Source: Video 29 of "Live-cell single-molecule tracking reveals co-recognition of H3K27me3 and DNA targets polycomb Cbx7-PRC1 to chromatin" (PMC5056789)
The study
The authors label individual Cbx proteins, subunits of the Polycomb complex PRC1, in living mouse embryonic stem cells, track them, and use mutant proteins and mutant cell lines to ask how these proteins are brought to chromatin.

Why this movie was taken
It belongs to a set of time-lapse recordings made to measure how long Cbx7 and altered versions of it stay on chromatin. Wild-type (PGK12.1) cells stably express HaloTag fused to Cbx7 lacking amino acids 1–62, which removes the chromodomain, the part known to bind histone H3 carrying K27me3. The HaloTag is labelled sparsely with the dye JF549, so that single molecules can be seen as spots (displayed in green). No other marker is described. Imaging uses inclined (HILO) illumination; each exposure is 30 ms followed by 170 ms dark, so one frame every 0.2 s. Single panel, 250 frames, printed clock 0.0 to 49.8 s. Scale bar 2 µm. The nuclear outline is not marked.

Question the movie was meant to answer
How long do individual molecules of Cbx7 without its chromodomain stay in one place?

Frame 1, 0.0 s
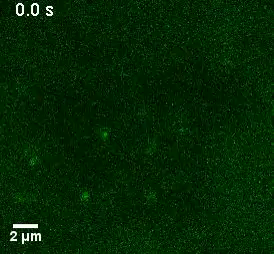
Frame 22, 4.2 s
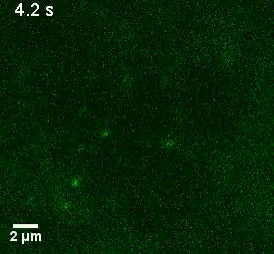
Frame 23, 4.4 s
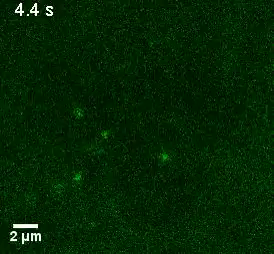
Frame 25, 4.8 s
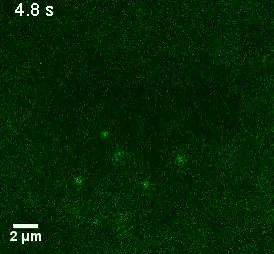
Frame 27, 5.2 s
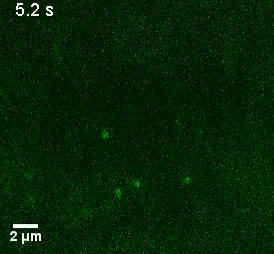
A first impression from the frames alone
Truncated Cbx7 is held at one almost immobile site for at least 42 s without its chromodomain. Seen: one spot is present from the first frame to 42.0 s and stays within about 0.2 µm, although it dims and widens at times. Two other sites last about 19–23 s. Known: the deleted domain binds H3K27me3, and the rest of the protein keeps a DNA-contact motif and the Ring1b-binding box. Inference: for a minority of molecules, H3K27me3 recognition is not needed to stay very long, and PRC1 partners or DNA may carry the hold. In the counts from my notes, 7 of 56 stays reach 4 s here against 22 of 138 in one movie of intact Cbx7. The share is similar, but from single cells. The site also moves very little over tens of seconds, so a constrained chromatin domain, an insoluble structure or an unrelated fluorescent speck must be considered.

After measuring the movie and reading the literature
One truncated Cbx7 molecule stays 42 seconds
In one cell, one spot (of 118 tracked) of Cbx7 lacking its histone-binding domain stays in place for at least 42 s and vanishes in one step; the paper's own curve already contains a stay this long, and what holds the molecule is untested.

What holds this molecule is untested: no bare-tag or dye control at this timing, no Ring1b-box deletion and no chromatin marker are available here.

Cbx7 normally holds chromatin partly through its chromodomain, which reads H3K27me3. Here that domain is missing, yet one molecule of 118 tracks in one cell stays put for the first 42 s. The pixels bear this out. The spot is above background in every one of frames 1 to 211 and disappears within a single frame. It was there at the start, so 42 s is a lower limit. Its scatter is 89 nm, much of it measurement error. It dims and widens between about 13 and 32 s and recovers, as a focus change would do. Two more sites last about 23 and 19 s.

The interpretation is partly supported. A rare long stay without H3K27me3 recognition is reasonable, but the partner is unidentified. ATL alone binds no DNA in the paper's gel shifts, yet stays of 10 s or more are fewer when ATL is also deleted (1 of 434 against 4 of 118), so ATL cannot be called dispensable. Ring1b need not be the anchor: intact Cbx7 stays longer without Ring1a and Ring1b, but the truncated protein was not tested. A stuck tag is a serious rival. HaloTag-NLS shows static spots lasting up to the full 6 s of its movie, and this site is at the still end of the range for intact Cbx7. Against it, the same lab reports a negligible long-lived NLS class at this timing.

The first reader's claim of equal shares fails: 7 of 118 stays reach 4 s here and 36 of 206 in the intact-Cbx7 movie, one cell each. This agrees with the paper.

The finding is already in the paper. Fig 4E draws this construct's survival to about 44 s, ending at one track in 3471, and Supplementary file 2 lists a stable class of 2.1%. The bleaching control allows a 42 s lifetime. The tail seems to lie above the two-exponential fit, about five tracks past 30 s where about one is expected, but I read this from a small plot. Such outliers are known: steroid receptors give 30-40 s stays at about 0.25%, and DNA-binding mutants keep some long stays.

The result is real but ordinary: one example from a plotted tail. An NLS control at 30/170 ms with its tail counted, beside a Ring1b-box deletion of the truncated protein, would decide the cause.

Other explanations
1. Stuck tag, insoluble structure or dye speck (about 25%). For: HaloTag-NLS, which should not bind, gives an in-nucleus static spot for 134 frames (4 s, still there at the end), another for about 60 frames, and one near the edge through all 200 frames (6 s); A is very still. Against: those spots are seen for at most 6 s and at about three times the laser power; the same lab reports a negligible long-lived class for NLS at 30/170 ms (PMC5970213). A many-dye aggregate should not vanish in one frame; a single stuck dye could.

2. Tethering by PRC1 partners through the Ring1b box (about 15%). For: the box is kept. Against: intact Cbx7 stays longer, not shorter, in Ring1a/b dKO cells (10.6 against 7.3 s; 10 of 256 tracks >=20 s). This used intact Cbx7, so it does not exclude the rival.

3. Contact through ATL (about 6%). For: fewer stays >=10 s when ATL is also deleted (1/434 against 4/118). Against: ATL alone binds no DNA detectably in gel shifts; the >=4 s share does not differ.

4. Several molecules in turn at one site (about 2%). Against: no gap in 211 frames, one final step.

5. Drift, repeated frames or compression (about 2%). Against: checks.

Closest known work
Nearest: PMC5056789 (source, opened): same construct and timing; a stay of about 44 s plotted. Left as new: only the description of this one site.
PMC5482060 (opened): steroid receptors with broken DNA-binding domains keep a small long-lived class, tethering proposed; outliers of 30-40 s at about 0.25%. Same kind of result in another protein.
PMC5970213 (opened): same lab and timing; H3K27M cuts Cbx7's bound fraction but not its residence time; NLS long-lived class negligible. No chromodomain deletion in the passages read.
PMC7873255 (opened): RING1B molecules visible for 100 s or more; 50% of bound CBX7 stable, limited by bleaching. No chromodomain deletion in the passages read.
PMC6411926 (abstract in search only; not opened): CBX8 chromodomain drives chromatin association through DNA and H3K27me3.

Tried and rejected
Frame duplication and drift as the cause. Equal share of long stays with and without the chromodomain: not reproduced, 17% against 6%. My earlier wording that the hold does not need ATL: withdrawn, 4/118 against 1/434 at >=10 s. My earlier wording that A's stillness is not special: narrowed, it is at the still end of the intact range. A many-dye particle at A: no clear step before the final loss; site B drops from about 65 to 42 near 19 s while in focus, so two dyes there cannot be excluded. DNA hold by ATL alone: disfavoured by the paper's gel shifts.

